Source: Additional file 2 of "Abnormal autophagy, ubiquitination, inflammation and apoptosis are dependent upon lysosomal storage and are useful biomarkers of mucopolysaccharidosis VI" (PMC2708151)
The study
Mucopolysaccharidosis VI (MPS VI) is an inherited lack of the lysosomal enzyme arylsulfatase B, which normally helps break down dermatan sulfate. The authors use skin fibroblasts from patients and a rat model to study how lysosomal storage relates to other cell pathways, including autophagy.

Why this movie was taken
To follow EGF, which binds its receptor and is normally taken up and degraded through lysosomes. Living human MPS VI skin fibroblasts were starved for 2 h, loaded for 1 h at 4°C with Alexa Fluor 488-labelled EGF (green) and LysoTracker Red, a dye for acidic compartments such as lysosomes (red), then washed and given fresh serum medium. Yellow is green and red overlap; grey is transmitted light. Single panel, 63x objective, maximum projections of z-stacks about 10 µm thick, one frame per 15 min, 37 frames, 9 h; clock upper left. The printed scale bar reads 25 µm (the caption says 20 µm). A companion movie shows normal fibroblasts.

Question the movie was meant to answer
What happens over time to the loaded EGF signal and its overlap with LysoTracker in MPS VI fibroblasts?

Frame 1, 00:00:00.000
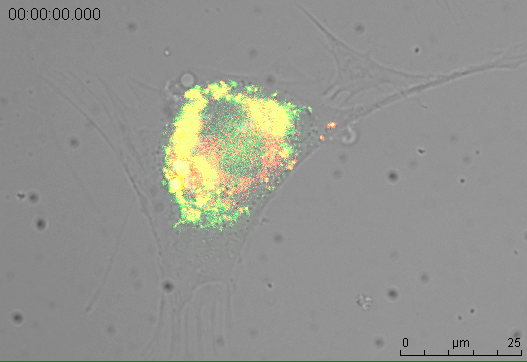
A skin fibroblast from an MPS VI patient is beginning its chase with a load of EGF. Normally, EGF binds its receptor, the pair is drawn in by endocytosis and sorted through early and late endosomes, and acid hydrolases degrade both in lysosomes, ending the signal. Without arylsulfatase B, dermatan sulfate accumulates in lysosomes, and the experiment asks whether that crowding slows disposal of a cargo the missing enzyme does not itself digest.

The cell is spread and attached, with thin lamellae and fibre-like ridges almost free of label; one small bleb already stands at its upper left margin. EGF and LysoTracker already overlap in dense masses around a weakly labelled central area, probably the nucleus, and the largest bright bodies could be swollen storage lysosomes. EGF without LysoTracker fringes these masses, as expected for ligand at the surface or in endosomes not yet acidified, while some LysoTracker-dominant patches hold little EGF. A few acidic puncta lie at the cell's tapered end, where it meets a long thin process.

Binding at 4°C should hold EGF at the plasma membrane, so this much overlap suggests uptake began before the first image. However, the projection stacks surface and deep signal, and the brightest areas look saturated, so overlap alone does not prove lysosomal delivery. The test is how long EGF persists.

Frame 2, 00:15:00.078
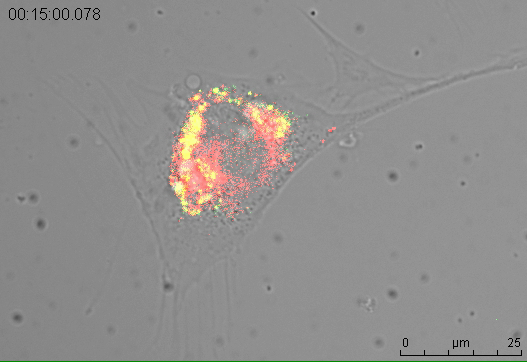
The fibroblast has lost about three quarters of its visible EGF area within 15 minutes, and most of what remains is in LysoTracker-positive bodies beside the nucleus. The EGF fringe and the haze over the nuclear region have nearly gone, consistent with surface or early endosomal ligand being internalised, recycled or released into the medium. The large overlapping masses have shrunk to separate clusters amid LysoTracker with little EGF, so part of the earlier broad overlap was probably saturated or stacked signal.

Acidic compartments remain abundant, and the outlying puncta at the base of the thin process now show almost only LysoTracker. Some EGF may already have been digested, but in other cells lysosomal degradation usually takes longer, from tens of minutes to hours. Bleaching could also contribute, since Alexa 488 is not strongly quenched by acid. The early drop therefore does not show normal lysosomal clearance; the informative pool is the EGF still held in acidic bodies.

A rounded, refractile swelling has also appeared beneath the cluster on the far side of the nucleus, near the upper margin. It is probably a nascent bleb, where membrane is starting to lift off the actin cortex.

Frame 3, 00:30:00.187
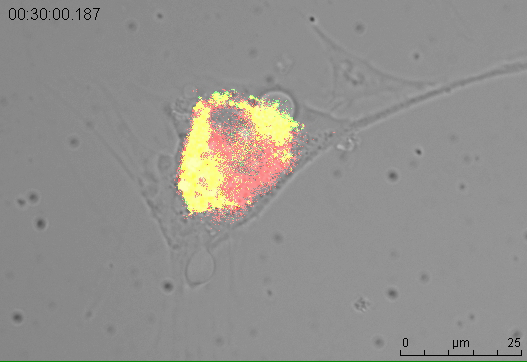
The fibroblast is still holding a large EGF load: EGF again fills broad LysoTracker-positive masses flanking the probable nucleus. The washed cell has little new EGF to draw on and cannot remake digested ligand, so the fall at 15 minutes was probably not mainly degradation, release or bleaching, as I suggested. LysoTracker rose too, which points to a shared change in focus or cell thickness, although concentration of dispersed ligand into acidic bodies could add to it. The overlap now spreads with its brightness and looks saturated, so it cannot be read as new delivery.

The cell is also changing shape. Its lower lamella has drawn in, and a new, egg-shaped bleb bulges from that end. A second, rounded bleb stands clear of the upper margin, probably grown from the swelling seen at 15 minutes; it is separate from the small bleb that has sat at the upper left margin since the start. Blebs generally form when cortical contraction pushes membrane off the actin cortex; rewarming, serum, EGF signalling or light stress could be driving it. Such contraction would stack vesicles more thickly around the nucleus.

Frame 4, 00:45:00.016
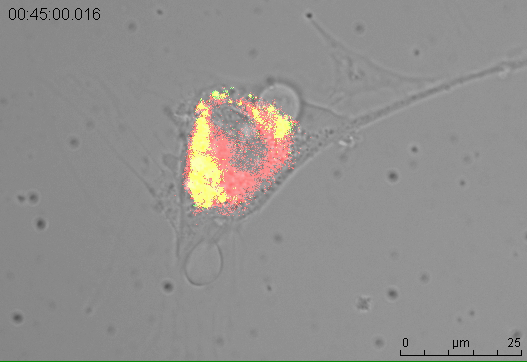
The fibroblast now retains its EGF unevenly. The cluster beside the upper bleb has shrunk to a few patches, while the large mass on the opposite side of the probable nucleus has narrowed only modestly. LysoTracker still occupies much of the area the EGF left, so acidic compartments there persist with less detectable ligand. That fits local digestion or movement of EGF-carrying vesicles, and a uniform loss such as bleaching alone explains it less well. A weaker cluster could still drop below the display threshold first, and with the earlier swings in signal, one interval cannot establish clearance. The persistent mass is the stronger candidate for slowly processed cargo.

The cell keeps contracting: its left margin has drawn inward and the upper bleb has clearly enlarged. Blebs usually retract within a minute or two, so finding them at the same two sites suggests either sustained detachment of membrane from cortex or repeated blebbing, perhaps from stress. Both remain essentially free of labelled vesicles.

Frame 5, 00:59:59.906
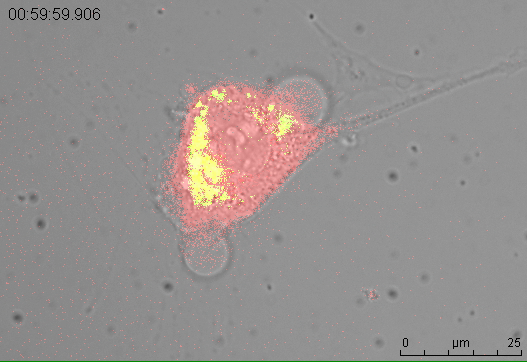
The fibroblast appears to have lost the confinement of LysoTracker to acidic bodies: signal now spreads through the cytoplasm, over the nucleus (nucleoli now distinct) and faintly into both blebs. This weakly basic dye is trapped by protonation, so lysosomes that lose acidity or become leaky would release it. Light-excited LysoTracker can itself damage lysosomes, and with enlarging blebs that would fit a stressed, possibly injured cell. However, specks also appear in cell-free medium, so higher gain or a lower display threshold probably contributes, and permeabilization is not proven.

EGF has not spread with it. The large mass beside the nucleus persists, somewhat thinned and broken at its edges, and the cluster near the upper bleb is slightly smaller. EGF therefore still sits in discrete compartments after an hour, with at most slow loss. Because LysoTracker is now everywhere, overlap no longer shows that those compartments are acidic.

The upper bleb has grown again, while the lower one sits closer to the cell body.

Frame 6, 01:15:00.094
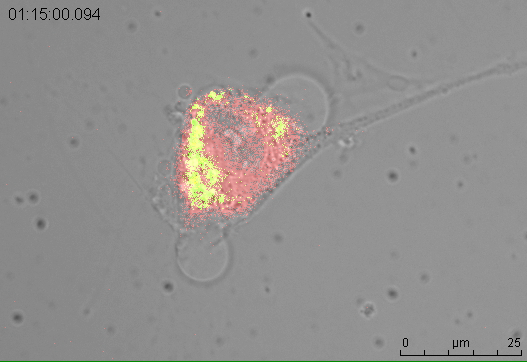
The fibroblast is still keeping its EGF in compartments beside the nucleus. The large mass holds its position and outline with only a few more gaps, and the smaller cluster near the upper bleb has thinned slightly. Seventy-five minutes into the chase, any clearance is slow.

LysoTracker is what fell: it has faded over the nucleus and from both blebs, and EGF now outweighs it in parts of the mass. Since the cell cannot gain EGF, those compartments have probably lost dye, through bleaching or weakened acidity. Specks in the medium vanished too, so detection or display clearly contributed to the earlier spread. Yet LysoTracker still fills the perinuclear cytoplasm diffusely rather than returning to distinct puncta, so impaired trapping remains possible.

Both large blebs have grown, while the small bleb at the upper left margin, present since the start, has barely changed in size. Growth of the large blebs without visible retraction favours sustained membrane detachment in a stressed cell, which could itself slow EGF degradation independently of MPS VI storage.

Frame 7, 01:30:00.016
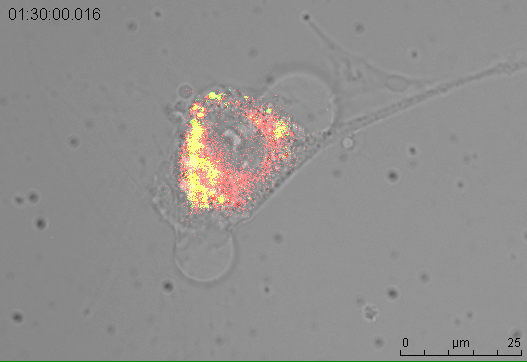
The fibroblast again holds LysoTracker mainly where its acidic organelles should be. Dye has cleared from over most of the nucleus and from the cell's edges, yet it has strengthened within the EGF-rich mass, where overlap is once more nearly complete. A uniform fall in dye or gain would not raise one region while lowering another, so compartments that still maintain a proton gradient are probably retrapping LysoTracker, although a changed offset and contrast could mimic this. My suggestion at 75 minutes that the EGF compartments had lost dye or acidity now looks weaker, and wholesale lysosomal rupture is unlikely.

EGF itself has barely changed: the large mass keeps its outline, and the smaller cluster near the upper bleb is only slightly more compact. After 90 minutes, ligand thus remains in probably acidic compartments, which favours slow processing over failed delivery.

Both large blebs have widened slightly and remain almost unlabelled, so cell stress still complicates a storage-specific explanation.

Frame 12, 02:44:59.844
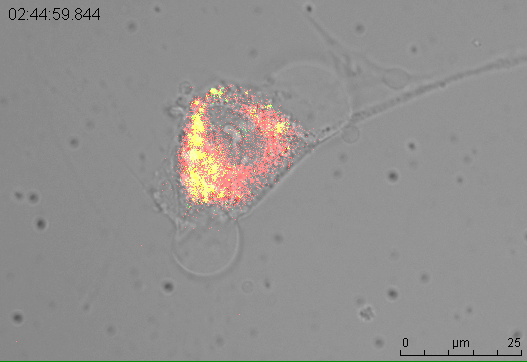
The fibroblast still holds most of its visible EGF in LysoTracker-positive compartments beside the nucleus, 2 h 45 min into the chase. The large mass keeps its place, though its upper part now looks more like a string of separate clusters, and the small groups near the upper bleb and cell margin remain. This could reflect gradual digestion or rearrangement of vesicles, but net loss is small. In many normal cell types, much internalised EGF is degraded within a few hours, so slow processing is plausible, although only the companion movie can establish a delay.

EGF signal swelled across the cell near 2 h and fell back within 15 minutes, too reversible for uptake or degradation, so detection probably varied. LysoTracker also dipped and recovered, so my 90-minute case for dye retrapping was too strong.

The upper bleb has widened and its outline has faded, as expected if it is swelling with dilute cytosol. The lower bleb is broader but shorter. Neither has retracted, so the cell probably remains stressed.

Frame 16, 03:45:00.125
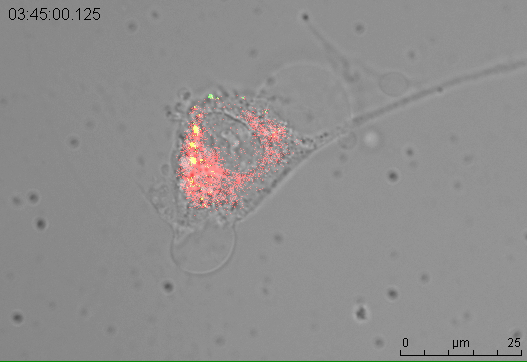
The fibroblast now appears to be losing EGF from its perinuclear acidic compartments, though unevenly. The large mass beside the nucleus has dwindled to three compact EGF-rich bodies in a row and scattered specks, while the group near the upper bleb has almost gone. LysoTracker still fills much of the vacated area, which fits slow digestion inside surviving acidic organelles; release or bleaching could also contribute. The loss is not smooth: EGF fell by 3 h 15 min, partly returned at 3 h 30 min and fell again. That return cannot be new ligand, so only the downward trend is credible. The three bodies outlast each dip, so they probably hold the most EGF or process it most slowly.

LysoTracker has also weakened, and a remaining EGF spot at the upper margin now shows little of it, through dye loss or a poorly acidified compartment.

Both blebs have stopped growing noticeably, and the nuclear outline remains sharp, arguing against rapid lysis; stress is still likely.

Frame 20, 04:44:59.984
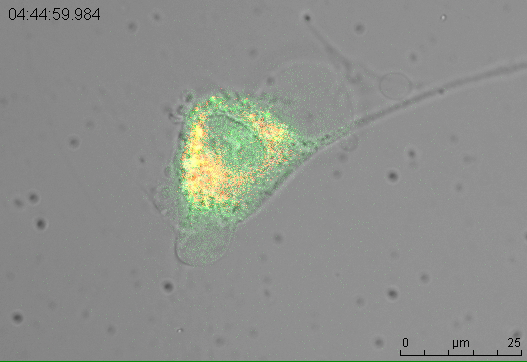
The fibroblast still holds EGF in its perinuclear acidic compartments at 4 h 45 min, more than I credited. The three EGF-rich bodies beside the nucleus stayed in place all hour, and by 4 h 30 min EGF was again detectable through the surrounding LysoTracker-positive mass and near the upper bleb. As digested ligand cannot return, my note at 3 h 45 min overstated the loss: much of that EGF had probably only dropped below the detection limit.

Within the last 15 minutes, signal in the EGF channel then spread over cytoplasm, nucleus and both blebs. New uptake cannot explain this, and faint specks in the medium point to raised detection, perhaps revealing autofluorescence. Leakage of labelled fragments from lysosomes is possible, but LysoTracker remains perinuclear, which argues against wholesale rupture.

The lower bleb has shrunk slightly, suggesting partial retraction or deflation, while the upper one persists with a fainter rim.

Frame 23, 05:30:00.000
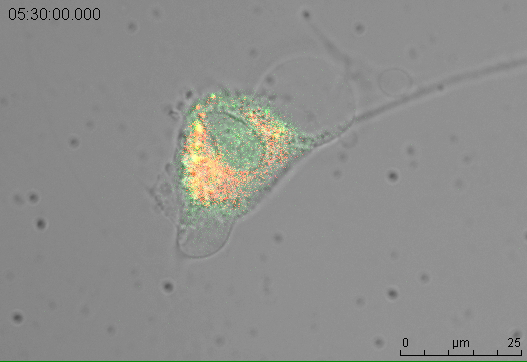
The fibroblast still retains EGF in the compact bodies along the outer side of the nucleus, five and a half hours into the chase, while LysoTracker now dominates the rest of the perinuclear mass and the group on the opposite side. That pattern would fit acidic organelles that have digested much of their ligand beside a few that process it slowly. However, the shift appeared only in the last 15 minutes, after EGF-channel signal had peaked across cell and medium at 5 h 15 min, so it is not yet evidence of clearance.

The diffuse EGF-channel signal has largely left the blebs, supporting raised detection over a burst of leakage. A weak haze remains over nucleus and cytoplasm although the medium is clean, probably autofluorescence, possibly some released label. LysoTracker's perinuclear confinement suggests many organelles remain acidic.

The lower bleb is slightly shorter; the upper one persists. Its rim is sharp again, so the fading I attributed to dilute cytosol was probably focus.

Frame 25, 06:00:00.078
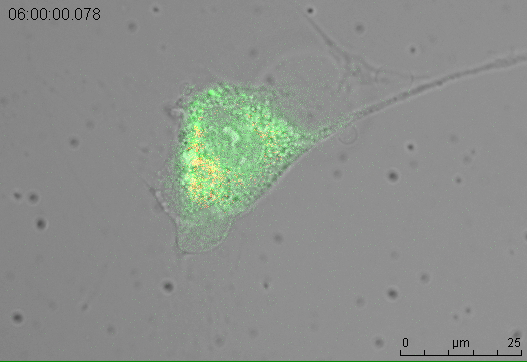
The fibroblast is showing less LysoTracker in its acidic organelles. By 5 h 45 min the dye had thinned across the perinuclear mass, and now the group opposite it has faded to scattered specks, leaving mainly a patch below the EGF-rich bodies; overall, LysoTracker covers about a third of its area at 5 h 30 min. Bleaching, dye washing out after loading or weakening acidity could all do this, and LysoTracker alone cannot separate them.

Depth is a further candidate, because the second step of the loss coincides with a focus shift: the nuclear rim has blurred and a nucleolus-like body stands out, while the process and thin margin are sharper. The same shift explains the blurred rim better than nuclear breakdown does.

EGF persists in the bodies along the outer side of the nucleus, but EGF-channel signal has also risen across cytoplasm, nucleus and lower bleb, only in the last 15 minutes. Specks in the medium again favour raised detection and autofluorescence, although some released label is possible. The apparent LysoTracker dominance at 5 h 30 min was therefore not reliable evidence of ligand digestion.

Both large blebs persist, consistent with continuing stress.

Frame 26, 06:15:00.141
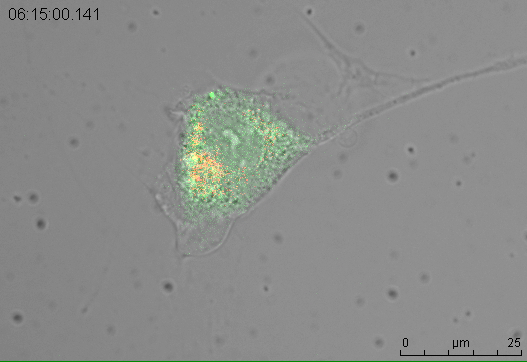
The fibroblast still keeps LysoTracker in acidic organelles beside and opposite the nucleus, in about the same amount as 15 minutes earlier. The main patch below the EGF-rich bodies now looks LysoTracker-dominant because EGF-channel signal fell, not because dye returned. LysoTracker remains weaker and grainier than in the first hours, so gradual bleaching, washout or reduced acidity is still possible.

The diffuse EGF-channel signal has dropped within 15 minutes over nucleus, cytoplasm and lower bleb, along with most specks in the medium. Such a reversible, shared change again argues for varying detection, not leakage or a burst of degradation. EGF persists in bodies on the nucleus's outer side and in a compact spot at the upper margin. That spot overlapped LysoTracker until about 3 h 30 min and now holds almost none, so it is probably a once-acidic compartment that has lost dye or acidity while keeping its ligand.

The upper bleb persists. The lower one is no longer a round balloon but a shorter, tapered lobe ending in a fine point, so it has partly deflated or been drawn back, perhaps as cortex re-formed under its membrane.

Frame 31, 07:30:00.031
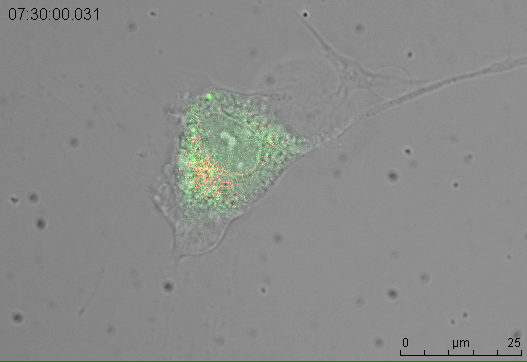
The fibroblast still has a LysoTracker-rich patch beside the nucleus, so the near-complete dye loss at 6 h 45 min was not permanent. LysoTracker faded on both sides of the nucleus, began recovering at 7 h and was strong again by 7 h 15 min, before easing slightly. Bleached dye cannot return, so bleaching alone does not explain the weak signal I noted at 6 h. Organelles could have briefly lost acidity and then retrapped dye, but given the earlier swings, varying detection is more likely. The nuclear rim is sharp at both the low and the peak, so focus alone is a poor explanation.

EGF remains as a compact, LysoTracker-poor spot at the upper margin throughout. The bodies on the nucleus's outer side nearly vanished at 7 h 15 min but stand out again now about as much as at 6 h 15 min, so there is no clear loss of their ligand over this interval. The surrounding haze may be largely autofluorescence and does not measure EGF.

The upper bleb and the tapered lower one persist. A thin-walled bleb beside the neighbouring cell, visible there since about 1 h and larger now, suggests stress not confined to this cell.

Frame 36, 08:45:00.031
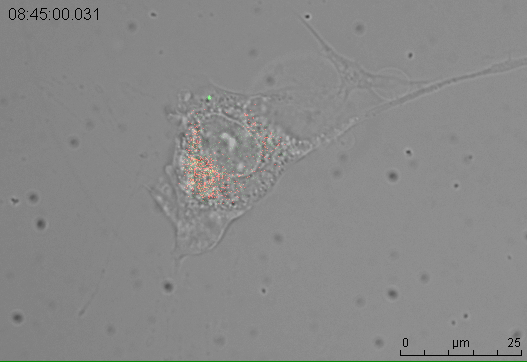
The fibroblast still maintains LysoTracker-positive organelles around the nucleus at 8 h 45 min, so some acidic compartments have probably survived the chase. EGF is now conspicuous only in the compact, LysoTracker-poor spot at the upper margin, with a few faint specks among the LysoTracker patch. That contrast overstates clearance: 15 minutes earlier EGF was visible in the bodies beside the nucleus while LysoTracker had nearly vanished. Over the last hour the two signals have swapped dominance from frame to frame, with LysoTracker strongest when the nuclear rim is sharp and EGF-channel haze strongest when it blurs. A shifting sampled depth therefore probably contributes, and organelles need not be cycling their acidity. It cannot be the whole cause, because at 6 h 45 min LysoTracker was nearly absent with the rim sharp.

Across hours, the large EGF mass has dwindled, consistent with slow, incomplete degradation, although bleaching or release could share in the loss. The marginal spot overlapped LysoTracker for the first three and a half hours, so it is more likely a compartment that stopped degrading its ligand, perhaps by losing acidity, than one never acidified.

The blebs persist, so chronic stress remains a competing explanation.

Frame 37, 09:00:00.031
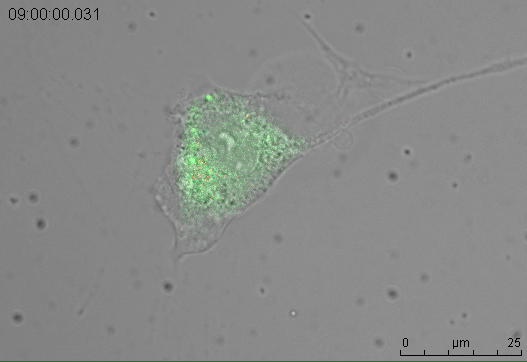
The fibroblast ends the 9 h chase with EGF probably still in the bodies along the outer side of the nucleus, which reappear where they sat before and stand out above a diffuse EGF-channel rise, alongside the persistent spot at the upper margin. Digested ligand cannot return, so the faint EGF at 8 h 45 min again understated what remained.

The haze covers cytoplasm and nucleus while LysoTracker falls to scattered specks. Lysosomes losing acidity and leaking label could do this, but the nuclear rim has blurred at the same time, as in the last hour's reversible swaps, so sampled depth and autofluorescence are likelier.

Over the whole movie, the initially dense, LysoTracker-overlapping EGF dwindled slowly and incompletely. The companion normal fibroblast cleared its load far sooner: its visible EGF fell to about 1% of the starting area by 1 h 15 min and was undetectable from 2 h 15 min, when this cell still showed about 16%. That supports delayed degradation in the patient cell. One persistently blebbing, probably stressed cell cannot show that storage is the cause, and the fluctuating signals preclude a reliable clearance rate or final overlap.

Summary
Fibroblasts normally carry EGF and its receptor through endosomes into acidic lysosomes, where hydrolases degrade both. Here, arylsulfatase B deficiency is expected to fill lysosomes with dermatan sulfate and may slow that disposal. At 0 h the cell held dense EGF around the nucleus, mostly overlapping LysoTracker. By 1 h EGF remained as one large mass and a smaller opposite cluster, while LysoTracker was briefly detected throughout the cell. At 2 h 45 min the large mass was still there. By 3 h 45 min EGF was concentrated in three compact bodies, although dimmer EGF reappeared by 4 h 30 min. From 4 h 45 min the EGF channel also showed a haze over the whole cell that had been absent just before, and it rose and fell while LysoTracker faded and partly recovered, probably reflecting detection, sampled depth and autofluorescence. Discrete EGF bodies persisted at 9 h amid sparse LysoTracker. The cell contracted and formed two large blebs in the first 15 to 30 min, so it was probably stressed throughout.

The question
EGF in this MPS VI fibroblast declined slowly and incompletely. Its visible area was about 23% of the start at 1 h 15 min, 16% at 2 h 15 min and 14% at 4 h 30 min, with brief rebounds and a dip to 3% at 3 h 45 min; some bodies were still visible at 9 h. The companion normal fibroblast fell to about 1% by 1 h 15 min and showed none from 2 h 15 min. Overlap was extensive early: LysoTracker covered about 73% of the visible EGF area at 0 h, when EGF also fringed the masses, and 94 to 100% from 15 min to 1 h 15 min. It was sparse by 9 h, but much of that fall came from weaker LysoTracker and EGF-channel haze, so it does not show EGF leaving lysosomes. Projection, early saturation and fluctuating signals prevent a clearance rate. The comparison supports delayed lysosomal degradation, but with one cell of each type, attributing the delay to storage requires more cells and a control for stress.

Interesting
First, an EGF spot at the upper margin stayed in place throughout. It overlapped LysoTracker until 3 h 30 min, then lost it by 3 h 45 min, and stayed almost LysoTracker-free through 9 h. It may be a lysosome that lost acidity or dye and stopped degrading its ligand. Confidence is high in persistence and loss of overlap, low in the cause. Ratiometric pH-sensitive EGF with LAMP1 and galectin-3 markers would test this.

Second, the upper bleb lasted for hours, whereas the lower one, round and widest near 2 h 45 min, became a shorter, pointed lobe by 6 h 15 min. Actin may have re-formed beneath detached membrane, allowing partial recovery from stress. Confidence is high in the shape change, low in the mechanism. Actin and myosin imaging, a viability dye and unilluminated or unloaded controls would help.

Third, the EGF bodies on the nucleus's outer side stayed nearly stationary while the opposite cluster faded earlier. Lysosomes may differ in degradative capacity or be immobilised by storage. Confidence is low to moderate, because depth varies. Faster volumetric tracking, cathepsin-activity probes and arylsulfatase B replacement would test this.

